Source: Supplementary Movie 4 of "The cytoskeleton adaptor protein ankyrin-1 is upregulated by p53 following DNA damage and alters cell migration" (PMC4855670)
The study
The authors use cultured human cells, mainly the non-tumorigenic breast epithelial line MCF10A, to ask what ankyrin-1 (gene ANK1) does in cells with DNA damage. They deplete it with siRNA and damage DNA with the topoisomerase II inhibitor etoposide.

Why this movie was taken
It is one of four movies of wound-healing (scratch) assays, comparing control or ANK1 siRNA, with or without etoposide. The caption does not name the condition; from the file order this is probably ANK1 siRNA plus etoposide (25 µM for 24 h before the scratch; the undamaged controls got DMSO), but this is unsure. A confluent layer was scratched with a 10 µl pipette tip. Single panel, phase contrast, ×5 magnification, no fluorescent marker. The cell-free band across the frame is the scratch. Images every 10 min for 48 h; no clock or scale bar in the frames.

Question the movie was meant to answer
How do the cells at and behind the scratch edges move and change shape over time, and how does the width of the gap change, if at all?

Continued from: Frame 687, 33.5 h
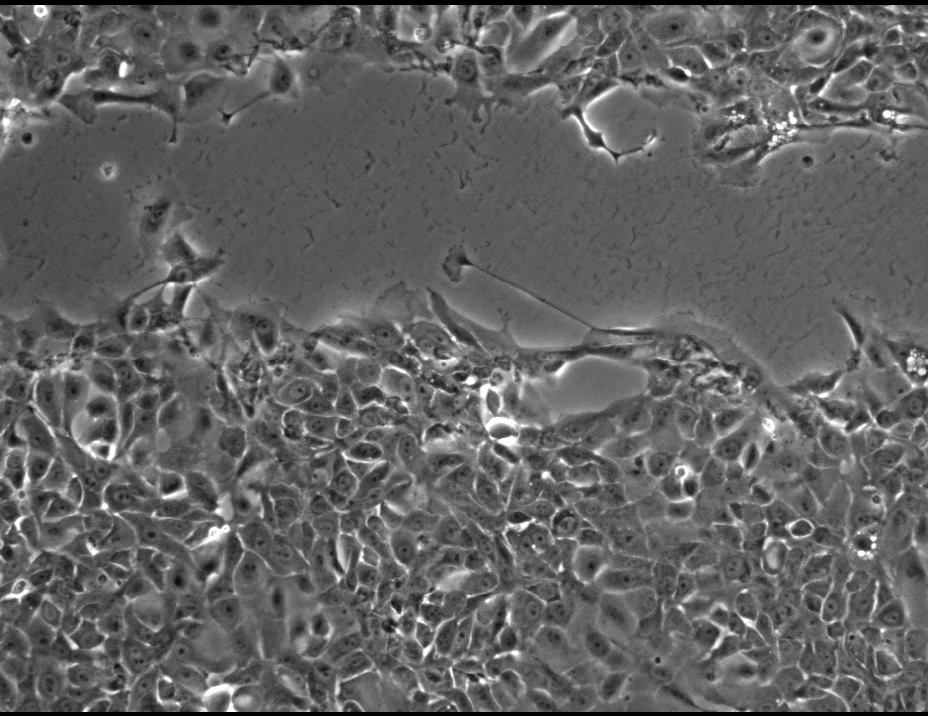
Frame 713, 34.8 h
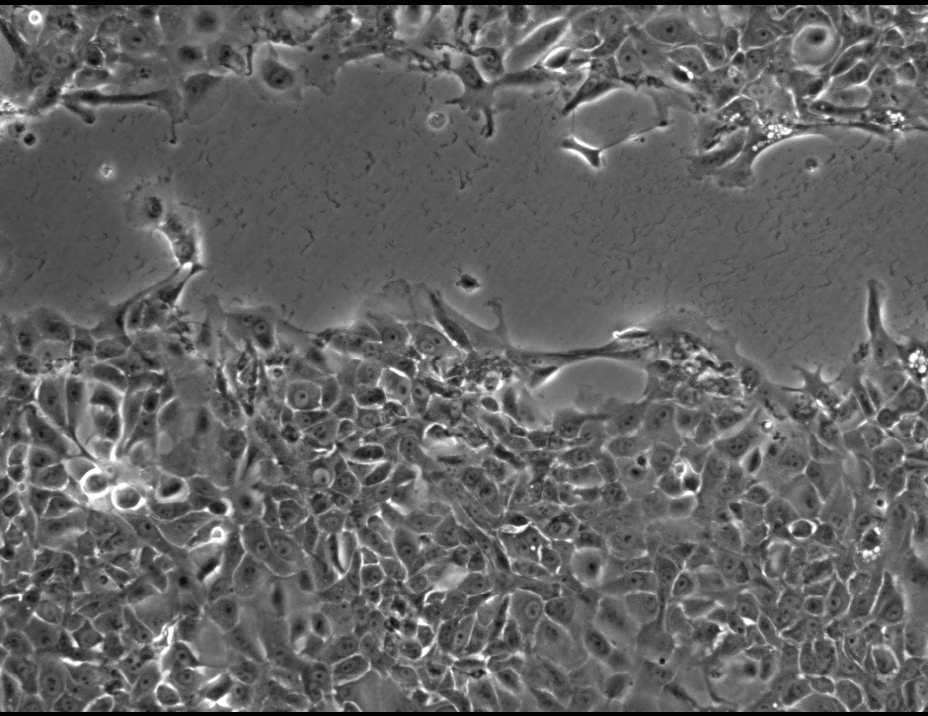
The sheet's tension is now breaking its own outgrowths and pulling neighbours out of shape. The tethered explorer's fan shrinks to a compact dark body by 34.0 h, and its thread parts between 34.6 and 34.8 h, leaving that small body stranded and a bright knot at the rim. So my claim that its front adhesions held was true only briefly. Without a clear nucleus, the piece may be a cell fragment.

Behind one end of the lower margin, several cells abruptly draw toward one point between 33.7 and 33.8 h, stretching radially. Two at the focus are smooth and round from about 34.2 h, and one becomes two-lobed at 34.8 h. Neighbours rounding for mitosis together could pull this hard on shared junctions, so division is at least as likely as local contraction or recoil after an attachment failed.

The upper Y-shaped cell becomes a three-armed body on thin threads, while the arc cell's long process retracts by 34.2 h. The lone cell and a neighbour align in a column, and another lower-edge cell straightens into the gap. The rounded cell by the hole elongates at 33.5 h, shows two dark bodies among blebs at 33.8 h and settles as two outlines by 34.2 h, probably a division. Hole and band remain open.

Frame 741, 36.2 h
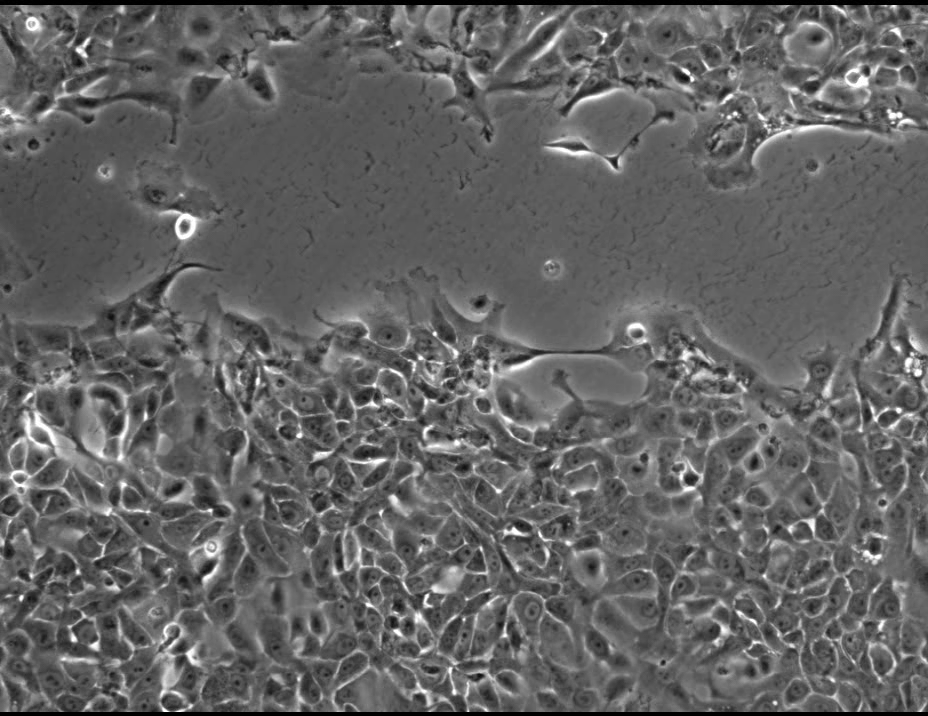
The tension focus behind one end of the lower margin is relaxing, probably because its rounded cells are dividing. One splits at about 34.8-35.0 h and flattens by 35.2 h; beside the other a second dark body appears at 35.3 h, it blebs until 35.7 h, and two cells lie side by side by 36.0 h. A third cell, behind the central hole, rounds, pairs clearly at 35.5 h and flattens. The neighbours above the focus stay stretched, and a bright cleft opens beside them by 35.9-36.2 h, so some load has probably shifted instead of disappearing.

In the gap, the column comes apart: its lower body rounds from 35.7 h and is left joined to the edge cell only by fine threads, while its upper nucleated part re-spreads. A smooth round body on retraction fibres suggests mitotic rounding, though lost adhesion could also round it. The stranded dark body moves back to the lower edge, where a lamella surrounds it by 36.2 h, so its isolation was temporary; recapture or uptake are both possible.

A lobe spreads into the central hole, then thins to a knobbed stalk, and the bridging strand narrows. On the upper side the three-armed cell loses one thread and elongates, while a nucleated neighbour broadens. Neither hole nor band closes.

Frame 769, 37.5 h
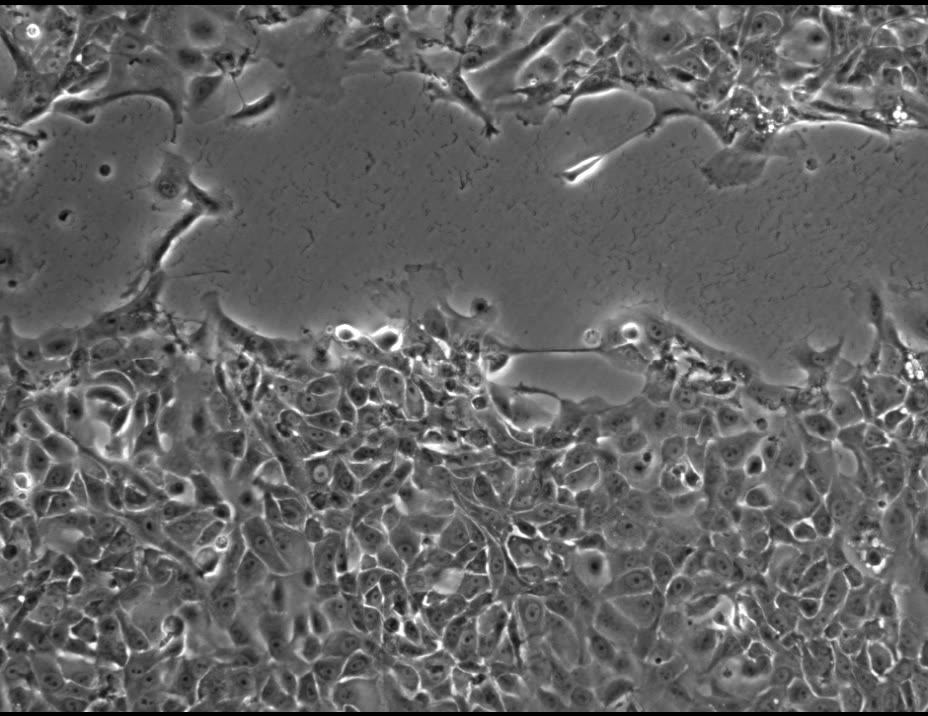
The cell stranded in mid-gap has divided, and its daughters now link the lower margin to the lone cell. The rounded body lengthens at 36.4 h, becomes a pair at 36.6 h and re-spreads into a slender chain by 36.9 h. Its threads were probably retraction fibres, and the daughters seem to re-spread along that line, as in other adherent cells. By 37.5 h the lone cell reaches almost to a thin process from the upper margin, so the band is nearly spanned by single cells, though still open.

The margins stay unstable. An upper cell peels into a tethered spindle, and the former three-armed cell collapses into one taut stalk with a forked tip. Near the central lower edge, a long process withdraws after 37.1 h and two neighbouring cells round up separately, a slender one at 37.2 h and a broad, flat, nucleated one at 37.3 h. Both could be entering mitosis or losing adhesion. The lobe in the central hole draws back, leaving the hole open.

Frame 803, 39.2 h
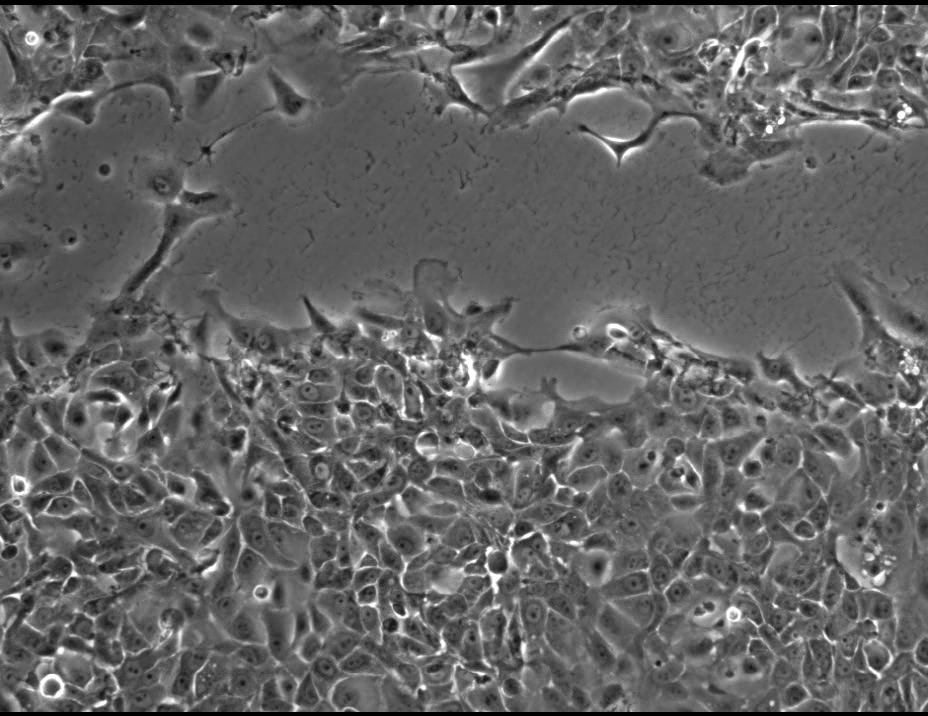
The single-cell bridge across the gap is now being built from both sides. The spindle peeled from the upper margin swings free of its tether, sends out a thin process by 38.1 h, then spreads a nucleated body while the process's branched tip comes close to the lone cell. The recent daughters still link that cell to the lower margin, so they hold, but as a chain and not a front.

Elsewhere traction still fails and recovers. The forked upper stalk recoils into a small bright ball by 38.1 h, then re-spreads with three arms by 38.7 h. With no pair, sudden adhesion loss is likelier than mitosis.

Of the two cells that rounded at the central lower edge, the slender one forms a small, blebbing pair at 37.7 h and flattens by 38.2 h, probably a division. The broad one stays round until 37.8 h, then bursts into blebs and granules by 38.2 h, so it rounded as if for mitosis and more likely died, although violent blebbing during division is not excluded. The compact dark body beside the central lamella extends a lobed process, so it is probably a living cell. The hole is probed again, and the band remains wide open.

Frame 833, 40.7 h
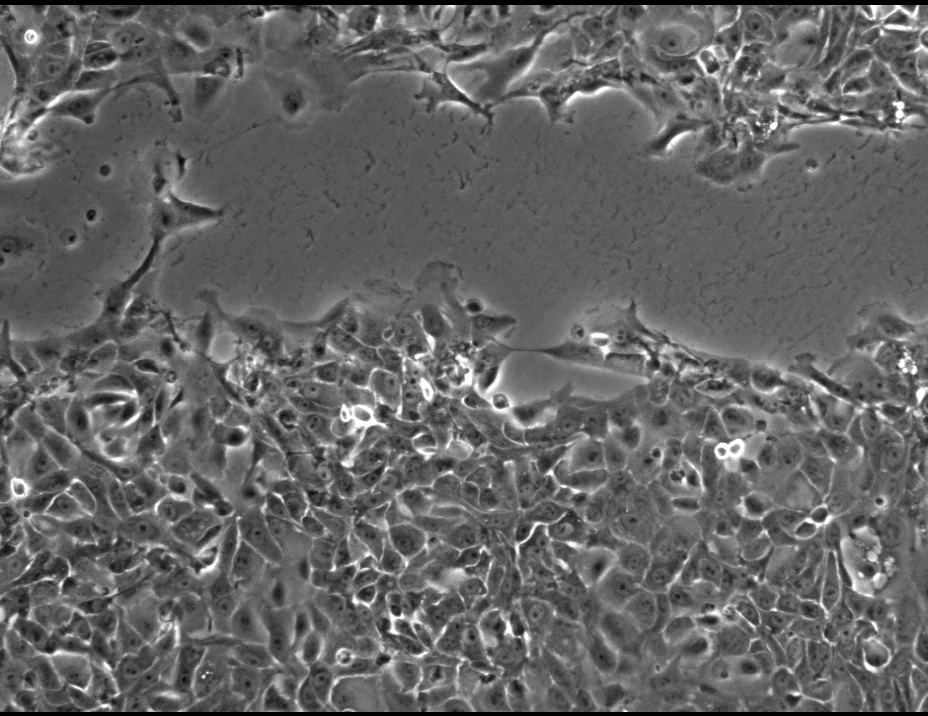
Single-cell outgrowths are failing again while the sheet behind keeps dividing, so the band stays wide open. The three-armed upper cell straightens into a taut, thin body by 39.4-39.9 h, loses its far attachment by 40.2 h and ends up short against the margin. A stalked lower-edge cell similarly falls back by 39.9 h, and broad lamellae then occupy that part of the rim. These quick recoils fit contractility outpacing distal adhesion.

The bridge is also weakening. The upper cell's body broadens while its process fades to a thread, leaving a dark tip beside the lone cell, which narrows by 40.7 h. The chain below it still holds.

Two divisions are convincing: a deep rounded cell pairs at 39.4 h and flattens by 39.7 h, and another rounds by 40.2 h and pairs by 40.7 h. A bright cluster nearer the edge remains unresolved. The dark central body compacts again, so my lobed process may have belonged to its neighbour. The central hole persists.

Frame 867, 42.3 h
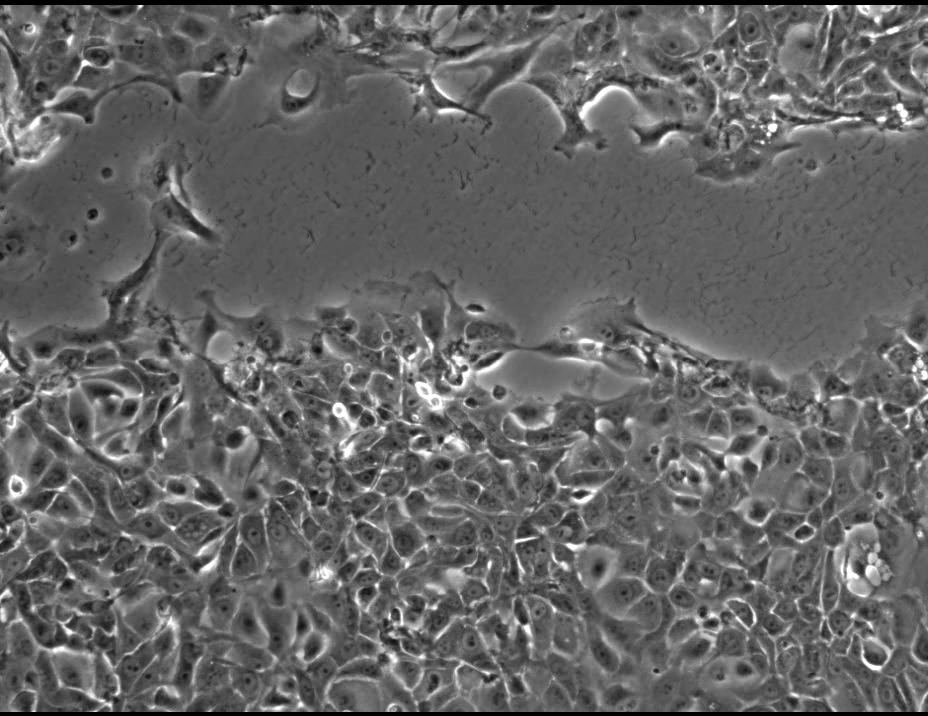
The upper edge is drawing in between its anchors, though the margin as a whole holds its place. Between 41.3 and 41.8 h the thin lamella between two upper-edge cells withdraws, leaving a smooth, deep arch back to the old torn rim, while the cell at its side keeps hold of the substrate and is drawn into a forked prong in the gap by 42.3 h. A concave edge held between fixed points fits actomyosin tension pulling on sparse adhesions, with failure of the lamella's attachments as the probable trigger.

The cell that had been bridging from above loses its fine thread, and a round, clear opening grows beside its nucleus from about 42.0 h; a vacuole or a hole through thinned cytoplasm are both possible. The lone cell narrows to a spindle, still chained to the lower margin.

The pair at 40.7 h flattens by 41.8 h, completing that division. In the unresolved cluster, a cell that had been round since 40.2 h splits in two at 41.5 h, so its mitosis took over an hour; a small round body stays beside the daughters. A granular remnant appearing deep in the sheet at 41.2 h suggests a death. The central hole narrows as a lobe spreads in but lengthens at one end; the band stays open.

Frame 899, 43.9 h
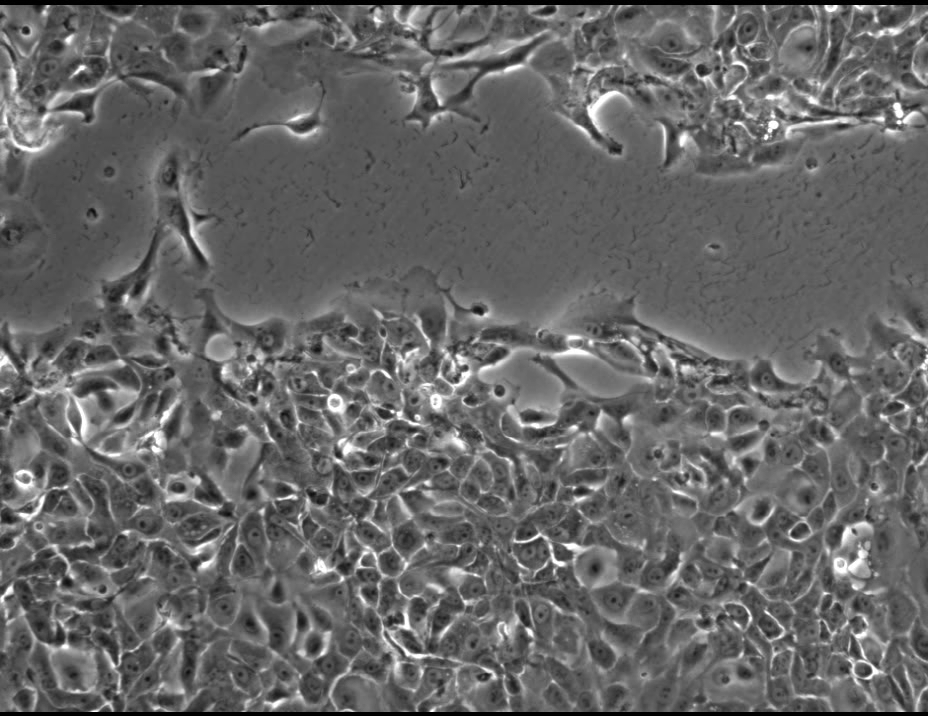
The upper cell with the clear opening has largely pulled free of its margin. Its broad cytoplasm draws in from 42.6 h, the opening collapses, and by 43.4 h a curved spindle hangs from the rim by a thread while extending a process toward the lone cell. Bare substrate now separates body and rim, so a hole through thinned cytoplasm is likelier than a vacuole. Contractility probably stripped its rear contacts while the front kept protruding.

The edges elsewhere are also reshaped. The forked upper prong tapers to one tip, its neighbour swings into a second prong across the arch, and a smooth concavity appears in the lower edge. Behind the other end of that edge, a nucleated cell narrows and becomes a dark, bright-rimmed lens between 43.5 and 43.9 h; the bright lines beside it come from the cell contracting, and it is probably entering mitosis.

Repair continues: a cell process crosses the central hole from about 43.1-43.4 h, dividing it in two. The lone cell and its companion straighten into a column, still chained to the lower margin, but the band stays wide open. Two round bodies near that edge remain unresolved.

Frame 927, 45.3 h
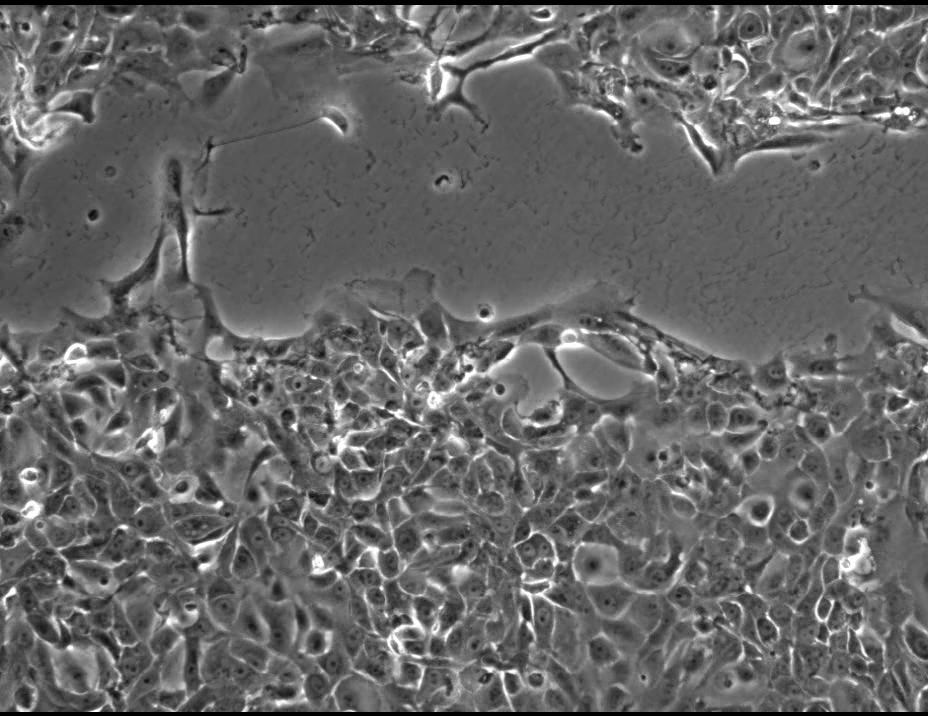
The mid-gap cells are trading anchors. The curved upper spindle loses its rim thread by about 44.1-44.3 h, so it is free of its sheet, and its process reaches the vicinity of the lone cell by 44.6 h. The tip then stays put while the compact body shifts away, drawing the process into a tether; distal adhesion or contact with that cell probably holds it. Below, the companion's second leg meets a process rising from the lower margin by 44.3-44.8 h, strengthening the chain. Beside that anchor the lower edge draws into a broad, smooth arc from about 44 h that persists at 45.3 h, as expected if the chain and the next attached cell are pulling on it.

On the upper margin, the deep arch collapses by 44.3 h as its first prong shortens, while the second draws its neighbour into a V, so traction is redistributed rather than advancing the front. A round body appears in mid-gap at 45.1-45.3 h, possibly a detached cell or fragment.

The bright-rimmed cell behind one end of the lower edge divides: it is a pair at 44.2 h, and the daughters have spread by 45.0 h. The strand dividing the central hole thins, and the band remains wide open.

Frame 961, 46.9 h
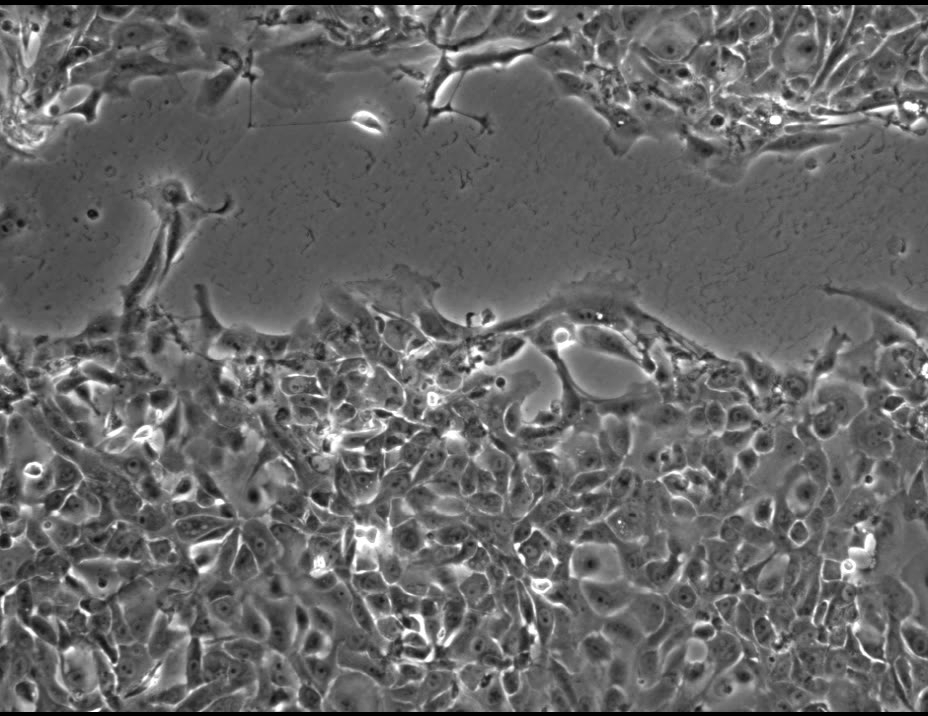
The mid-gap bridge is coming undone at both ends. The upper spindle's distal tip lets go near the lone cell by 45.8-46.1 h and recoils toward the upper margin, leaving by 46.6 h a kinked thread to the small bright body, so the anchorage I described was brief. Below, the lone cell's leg parts from the lower-margin process by about 46.1 h and swings in beside its companion. The two stay tied to that margin as a bundle, with a nucleated head that re-spreads by 46.9 h.

The V-shaped upper prong relaxes into flat lamellae, probably because losing tension lets protrusion resume. The strand in the central hole thickens and a lobe fills part of one side, reversing its earlier thinning.

Division continues: a round cell behind the lower edge pairs at 45.5 h and flattens by 46.1 h; a deeper one, round by 45.8 h, splits in two at 46.8 h. The mid-gap round body shifts to the lower edge within half an hour, probably drifting while detached. The band stays wide open.

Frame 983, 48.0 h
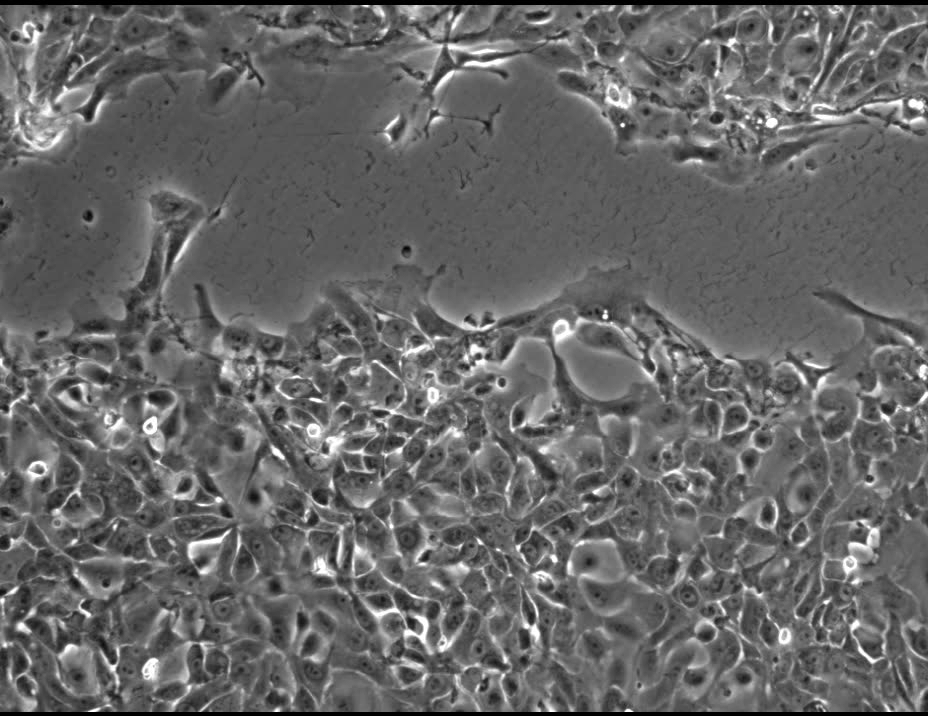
The wound ends open: the cells still protrude, contract and divide, but have not formed a lasting common front, and the open area is only about a quarter smaller than at the start. The small upper body, still trailing its thread, stretches until 47.5 h, draws compact by 47.7 h, and by 48.0 h spreads a thin skirt toward the branched upper cell. The lone cell's arm swings upward from 47.7 h, and by 48.0 h a fine thread runs from it toward the kinked thread that hangs from the upper margin, so a new contact may be forming across the gap. On the lower edge, an upright process drops back to the rim by about 47.5 h.

The deep pair that split at 46.8 h has flattened by about 47.5 h. In the upper sheet, two bright bodies appear side by side at 47.7 h, but they lie among debris and no single rounded parent is clear, so division there is only possible. Others deeper are round, and two turn bright and shrunken from about 47 h, perhaps dying. A dark body crosses the gap too fast for crawling, so it is probably drifting.

The strand persists across the still-open central hole. Over 48 h, unstable adhesion and cohesion seem more limiting than protrusion or proliferation, but blaming ankyrin-1 loss or etoposide requires the control movies.

